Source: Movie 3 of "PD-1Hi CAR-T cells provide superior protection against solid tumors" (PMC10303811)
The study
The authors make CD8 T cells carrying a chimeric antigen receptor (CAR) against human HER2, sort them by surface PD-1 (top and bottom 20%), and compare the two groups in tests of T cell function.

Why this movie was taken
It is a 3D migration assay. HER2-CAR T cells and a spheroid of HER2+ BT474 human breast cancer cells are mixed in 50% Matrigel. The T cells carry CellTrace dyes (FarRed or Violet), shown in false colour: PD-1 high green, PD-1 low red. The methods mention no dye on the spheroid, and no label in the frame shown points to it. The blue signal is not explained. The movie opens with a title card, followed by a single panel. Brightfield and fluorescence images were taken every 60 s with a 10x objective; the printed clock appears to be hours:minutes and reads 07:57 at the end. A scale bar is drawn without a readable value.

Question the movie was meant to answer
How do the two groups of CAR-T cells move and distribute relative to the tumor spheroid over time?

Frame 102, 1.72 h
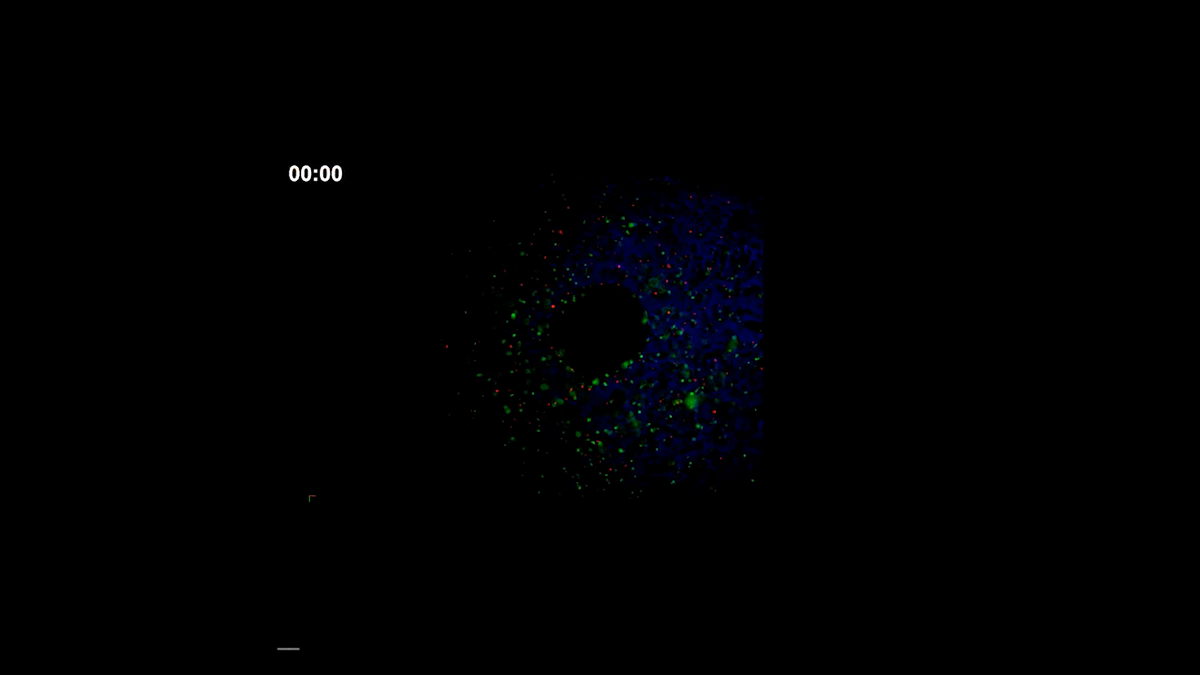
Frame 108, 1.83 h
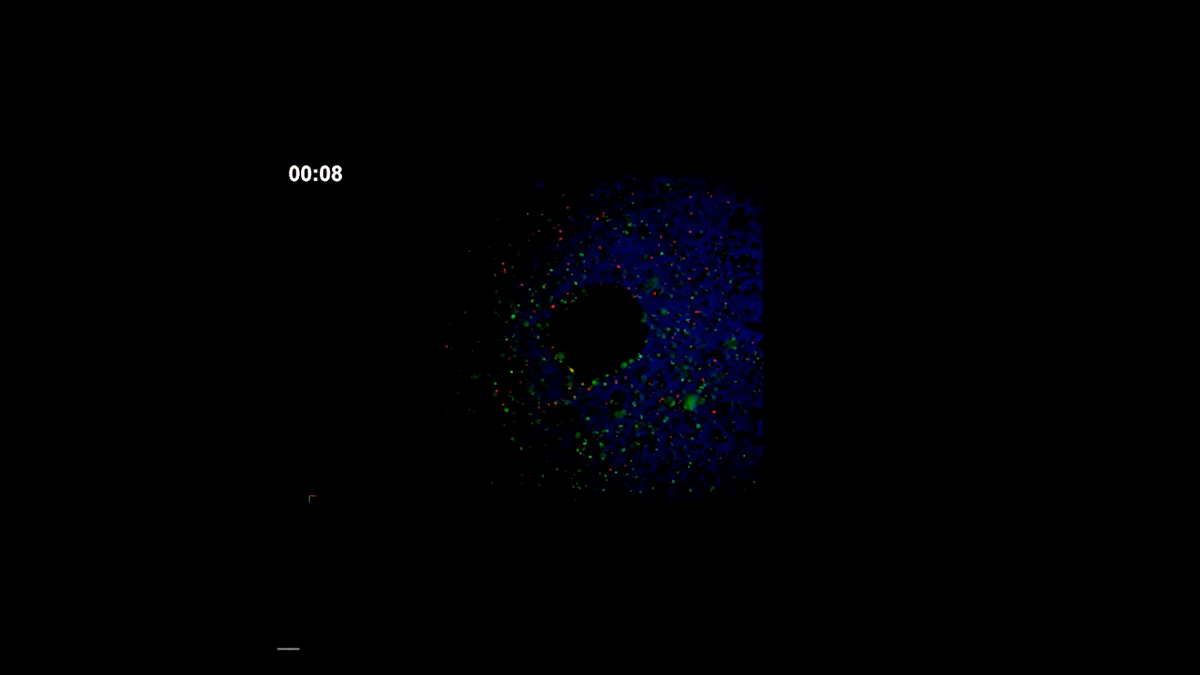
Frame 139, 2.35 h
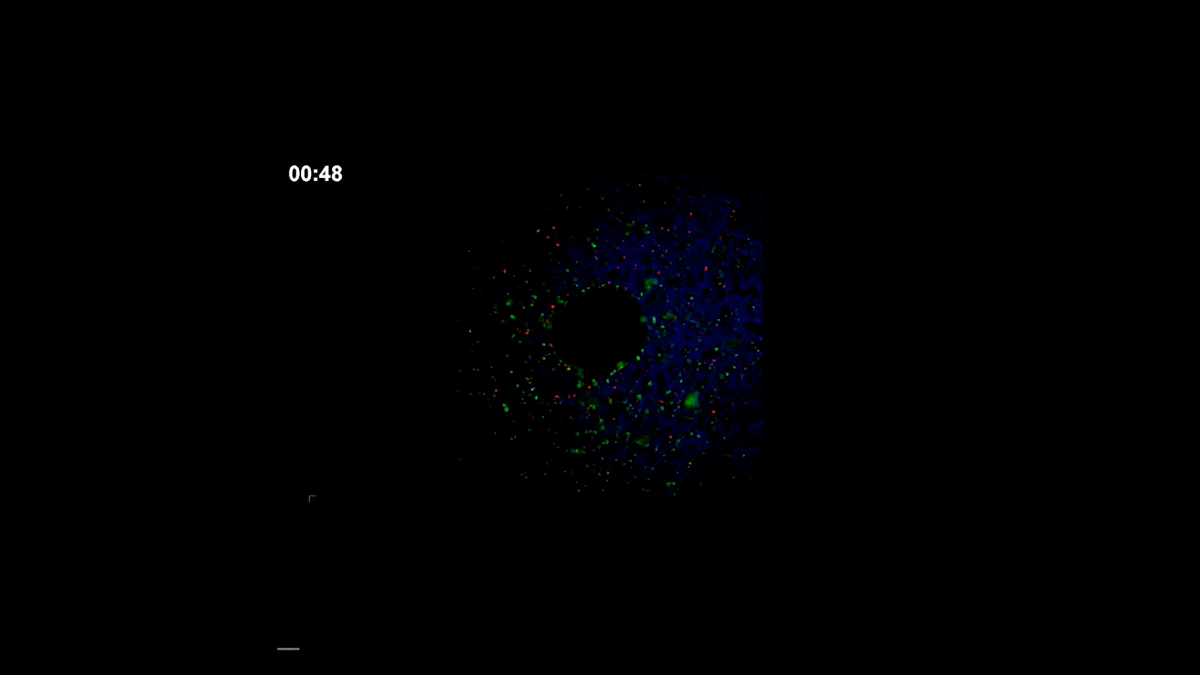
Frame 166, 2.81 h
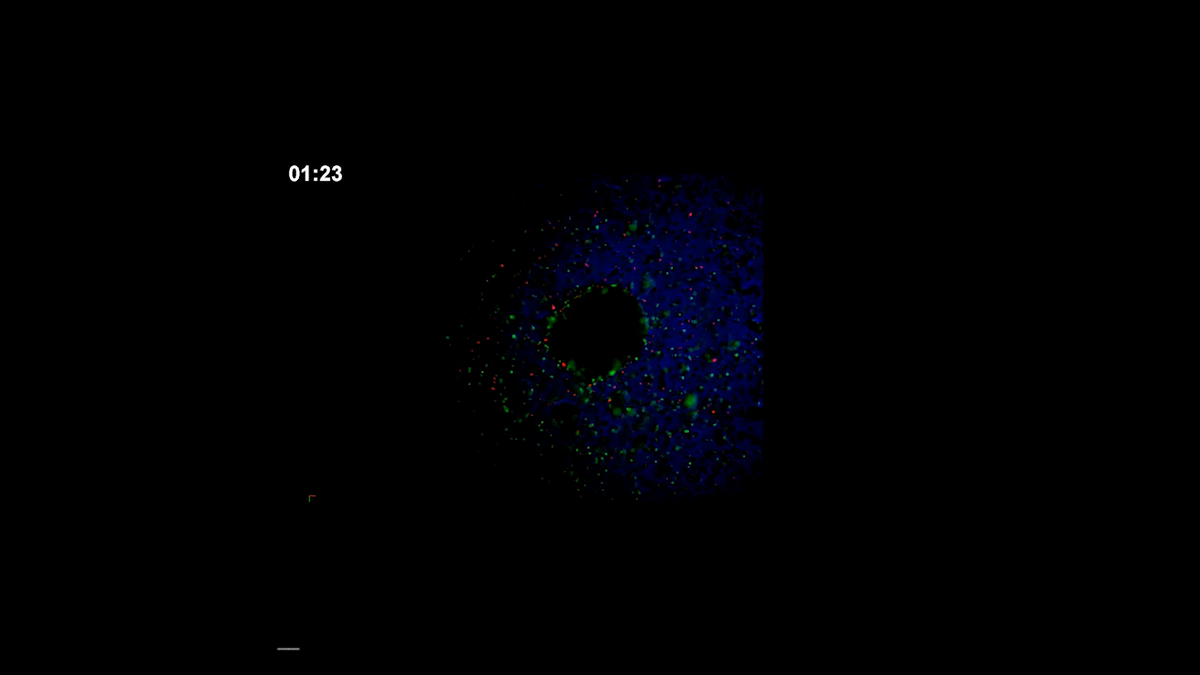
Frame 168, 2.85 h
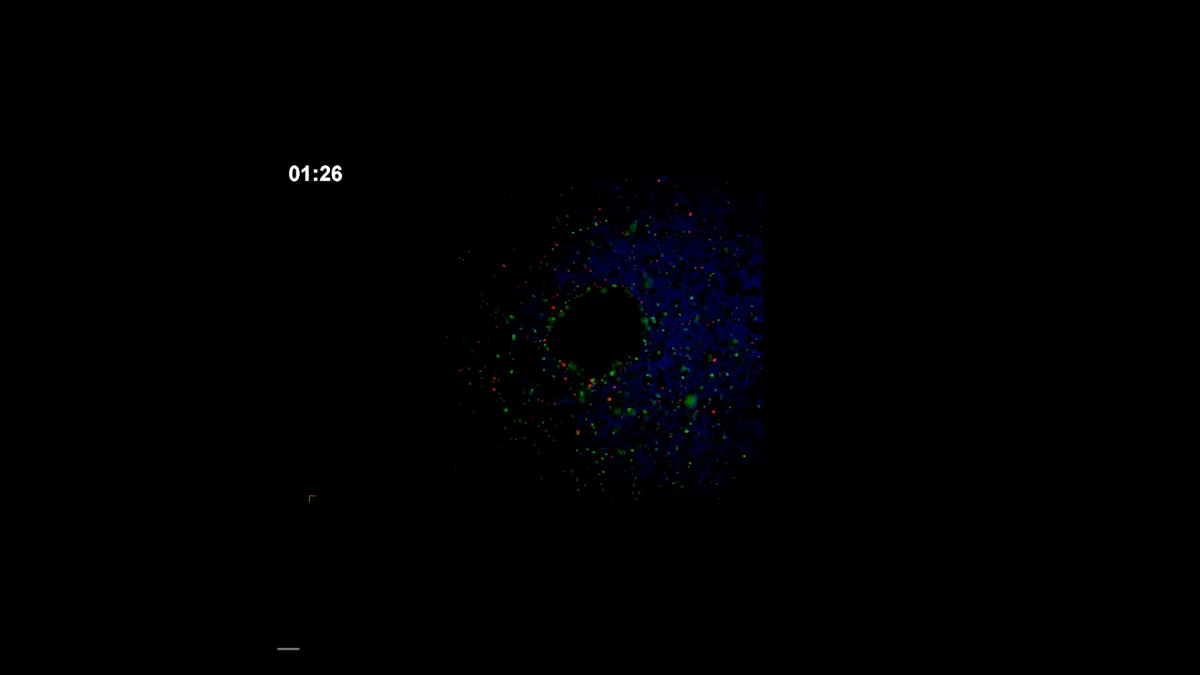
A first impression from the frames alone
Some PD-1 low cells appear frozen in place for all eight hours, including one that makes up part of the 'held at the tumor' signal. Seen: a bright PD-1 low spot lies at nearly the same place by the upper-left rim in almost every sheet frame from clock 00:00 to 07:57. Another PD-1 low spot in the gel, far from the tumor, is about as fixed. Earlier notes called the rim spot static only over short intervals and credited CAR-HER2 holding for the lasting upper-left PD-1 low presence. The gel cell is equally still with no tumor contact, so immobility alone does not show HER2 retention. Known: dead, unpolarised or matrix-trapped T cells do not crawl. Inference: the PD-1 low gate may include an immotile fraction, which would explain its lower average mobility without making every PD-1 low cell slower. These spots also stay visible to the end, which argues against wholesale fading of the PD-1 low dye, and they show little stage drift, so rim sliding is real. I cannot exclude different cells taking turns at one site.

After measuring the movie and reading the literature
Some CAR-T cells never move, in both groups
In one movie, two PD-1 low CAR-T cells stay almost fixed for eight hours, one at the tumor edge and one away from it in the gel, but PD-1 high cells that never move are found in a similar proportion (5 of 58 against 13 of 171 gel cells), as is already known for T cells in gels.

What cannot be decided comes first. Dead, resting, trapped or tumor-held cells need a viability dye and a HER2-negative spheroid to tell apart, and the paper's movies have neither. The cause below is inference from one field.

What is seen: the first reader was right that two PD-1 low spots stay at their places, one outside the upper-left rim and one in the gel beyond the green patch. Each is found in 366 of 366 frames, with steps of about 0.2 px and net shifts of 3.5 and 1.0 px. The same tracker reports long gaps at another site, so single objects are much likelier than cells taking turns. The rim cell is not quite frozen; it creeps inward more than any of 25 gel spots.

The interpretation holds in part. Cells without tumor contact are as still from step to step, so stillness alone does not show HER2 holding. It does not exclude holding either, and the rim cell's creep leaves that open. Parked cells are not peculiar to PD-1 low: of gel cells in the first frame, 18 of 58 PD-1 low and 53 of 171 PD-1 high are in place after an hour, and 5 of 58 and 13 of 171 at 7.5 h. One measure speaks against equality: counting re-found spots gives PD-1 low a small excess, 0.245 against 0.210 after an hour, which shrinks but mostly persists when spot number is matched. So a slightly larger PD-1 low fraction is possible, but small. The stated premise, lower PD-1 low mobility, is opposite to the paper's 2D result, and Movie 1 shows more parked PD-1 high cells. In Movie 2, 0 of 3 tracked PD-1 low cells were fixed.

The rim cell supplies 6-10% of red signal near the tumor and more of the bright red. Without it the red curve keeps its shape. Dye loss is real in 4 of 7 red spots, so persistence does not rule out fading. Slight inward drift of gel spots is seen, but they also shift sideways, so a pull by the tumor is not shown.

The likeliest account is an immotile fraction in both groups. The paper ignores static cells in 2D tracking and measures 3D by whole-region brightness; Figure 3F marks none. It is long known that only 20-50% of T cells migrate spontaneously in collagen, and arrested NK cells are described. Little is left as new beyond these cells and this gel. The observation is real and ordinary.

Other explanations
1. CAR-HER2 holding or pushing by neighbours at the rim. For: rim position, and more inward creep than 25 of 25 gel spots. Against: present there from 00:00; cells without tumor contact are equally still from step to step. About 30% for the rim cell, under 5% for the gel cell. Not tested.
2. Different cells taking turns. Against: 0 gaps in 366 frames, steps about 0.2 px. About 3%.
3. Dye debris or a corpse rather than an intact cell. Size fits cells but does not exclude it. About 10%. Hot pixels are disfavoured because spots drift relative to one another.
4. A larger immotile fraction in PD-1 low. For: small excess in link-free counts. Against: cohort counts alike, 5/58 and 13/171 at 7.5 h; opposite order in Movie 1. A small real 3D excess: about 30%. That it explains a group difference in mobility: about 8%; the paper reports PD-1 low as FASTER in 2D.
5. Mobile PD-1 low cells moving like PD-1 high: not settled. Linking gave shorter moves for red (median of moves over 2 px in 16 min: 4.96 v 6.58 px), but density biases it.

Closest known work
Nearest: PMC2276041 (opened), Friedl and Brocker 2000: in 3D collagen only 20-50% of T cells migrate spontaneously, the rest being briefly active or in a spherical non-migratory state. Same: a non-migratory T cell fraction in a gel without target contact. Differs: human non-activated CD4 cells, collagen, 90 min. What is left: that it also holds for these two PD-1-sorted CAR-T groups in Matrigel over 8 h, in one field.
PMC6650390 (opened): about 18% of NK cells in collagen nearly always arrested; arrested cells rounder and possibly dying. Differs: NK cells.
PMC7669268 (opened by keyword): CTL swarming to tumours; the words searched found no passage on fixed cells.
PMC4323926 (opened by keyword): 2D arrest coefficient, a method.
PMC11831232 (opening of abstract only): ErbB2 CAR-T in solid tumor models.

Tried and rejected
- Linked tracks: more still displacements in red than green (0.716 v 0.511 under 2 px in 16 min). Not used as evidence for a large PD-1 low excess, because it mixes gel and rim and depends on density; the gel-only link-free gap is 0.35 v 0.30, or 0.35 v 0.32 with matched number.
- Rim pair counts beyond 4 px: inflated by clustering.
- 'The fixed cell makes the PD-1 low rim signal': it is 6-10% of red within 60 px, though 12-35% of the bright red and most at the end. Without it the red time course still rises to 1.20 and ends at 0.79, against 1.15 and 0.79 with it; green ends at 1.62.
- Double-labelled cells: minor-channel signal may be display or compression bleed.
- An earlier by-eye reading that a Movie 2 PD-1 low cell stayed put was wrong: it moved 6.2 diameters.
- A hand-picked drift set was replaced by a stated rule, jitter <=0.2 px and sideways shift <=1.6 px; tracks that jumped to neighbours are excluded.
- Movie 1 was recounted without dark title frames.

